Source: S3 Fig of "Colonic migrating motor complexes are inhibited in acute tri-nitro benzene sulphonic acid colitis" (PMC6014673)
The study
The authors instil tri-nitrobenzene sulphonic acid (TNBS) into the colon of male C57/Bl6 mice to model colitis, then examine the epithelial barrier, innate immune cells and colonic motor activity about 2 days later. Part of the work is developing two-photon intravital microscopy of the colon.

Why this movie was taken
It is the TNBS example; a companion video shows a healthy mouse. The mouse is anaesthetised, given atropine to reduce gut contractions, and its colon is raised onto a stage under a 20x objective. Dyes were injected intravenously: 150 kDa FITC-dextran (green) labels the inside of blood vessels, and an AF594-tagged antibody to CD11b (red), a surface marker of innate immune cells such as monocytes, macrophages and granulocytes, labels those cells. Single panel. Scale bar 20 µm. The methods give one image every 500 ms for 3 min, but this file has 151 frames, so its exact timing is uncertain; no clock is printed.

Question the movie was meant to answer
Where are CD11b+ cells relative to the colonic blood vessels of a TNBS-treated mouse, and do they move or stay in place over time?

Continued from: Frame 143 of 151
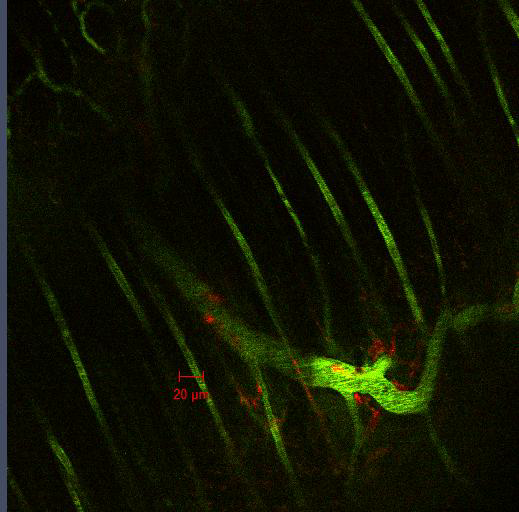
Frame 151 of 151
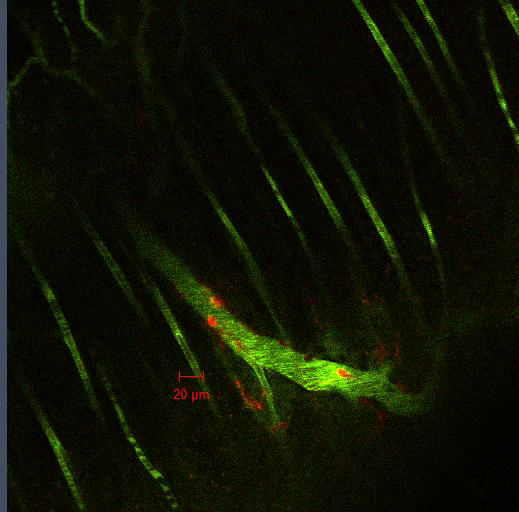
The CD11b+ cells end the recording still attached, as the wall tilts to the far end of the venule and back. The far-end patches and the long strand persist through the deeper view, then fade together as the two bright cells return within about 3 µm of their earlier sites. The dark body reappears roughly 30 µm from the farthest cell, again matching loss of focus rather than detachment. That cell brightens in this plane and keeps its advanced position, about 6 µm nearer the dark body than in the opening frames, while the dark body is still about 85 µm from the lower disc. The branch strand stays outside its vessel.

Midway, a separate branching network shows CD11b+ patches beside its vessels, so such cells extend beyond this venule. Shifting beads in one capillary, probably single-file red cells, indicate continuing flow.

Overall, most CD11b+ cells here are perivascular or wall-attached and stay put, a few probably make brief contacts, and one probably crawls slowly, at some 2-6 µm/min given the uncertain timing. I saw no emigration, though it could be missed in one moving plane. This movie alone cannot separate recruited cells from residents or attribute the pattern to TNBS.

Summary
The venule draining the colon's muscle capillaries acts as an attachment site for myeloid cells while blood continues to flow. In other inflamed tissues, LFA-1 supports firm adhesion and CD11b (part of Mac-1) supports crawling on ICAM-1 (PMC3603207). Here, CD11b+ cells lie along the venule from frame 1, and the main ones are still there at frame 151 (about 75 s at 0.5 s per frame, or 180 s if the file spans 3 min). The two bright cells and the dark body keep their spacing to about 1 µm in comparable views while the wall carries them. The farthest cell is the exception: it advances about 6 µm along the vessel toward them and stays there, with a tail trailing behind, so it is probably crawling slowly. As the wall tilts, other structures come into focus: the arching process (frame 17), the branching cover (frame 56), an oval, probably adherent cell (frame 59) and a far-end cluster (frame 143). These were probably there throughout. A few cells probably touched the wall only briefly (frames 58-61, 65, 69, 82-83, 91 and 105), several at one short stretch of wall. Streaks and shifting gaps in the dextran indicate continuing flow. I saw no emigration or obvious dextran leak; the dimming near frame 26 is an imaging change.

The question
Largely answered for this field. Most CD11b+ cells lie on or immediately beside the venule, with others along its small branch and some in the tissue; most muscle capillaries carry few (frames 1, 17, 56, 143, 151). The main cells stay in place: the bright cells stay about 17 µm apart and the dark body about 85-86 µm from the lower one. The farthest cell moves: its gap to the dark body falls from about 36 µm (frames 1-10) to 35 (frames 33-48), 32 (frames 49-54) and 30-31 µm (frame 70 onward). That is roughly 2-6 µm/min, given the uncertain timing. A minority probably contact the wall for one or a few frames, though focus changes weaken that evidence. Whether several cells are inside or outside the lumen stays unresolved. The companion healthy movie also shows CD11b+ cells along vessel margins, so perivascular position alone is not a sign of TNBS; different depth, vessels and brightness prevent a fair count between the two.

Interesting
1. Intravenous antibody labels processes apparently outside the lumen (arch, frames 17 and 56; branch strand, frame 151), although similarly sized dextran is largely retained. Antibody may cross the wall slowly, or perivascular macrophages may reach into the blood, as they do in mouse skin (PMC4961461). The extravascular position is fairly sure, the cause unknown. Test: isotype control, timed antibody injection, z-stacks with an endothelial label and CX3CR1-GFP mice.

2. CD11b+ cells cluster near small branches and a bend, with sparser cells between (frames 56, 143), and brief contacts recur within a few micrometres of one wall site (frames 69, 82, 91, 105). Local flow, adhesion molecules or a resident macrophage niche could favour these sites. Moderately sure of the clustering, from one venule; the repeated contacts could partly reflect focus. Test: map cells, flow speed and ICAM-1 across many venules, with ICAM-1 or Mac-1 blockade.

3. One attached cell probably crawls while its neighbours do not (compare frames 33-48 with 116-142). It may be an intraluminal patrolling or recruited leukocyte among settled perivascular cells. The displacement is well supported, because cells on both sides of it stay fixed; its being inside the vessel is less sure. Test: longer recordings with z-stacks and Ly6G and CX3CR1 labels, with Mac-1 blockade.

4. The wall keeps sliding and tilting despite atropine, often by 10 µm or more. Non-cholinergic muscle contraction could contribute, but so could breathing. The motion is certain, its source a guess. Test: record respiration alongside, then block muscle calcium channels locally.

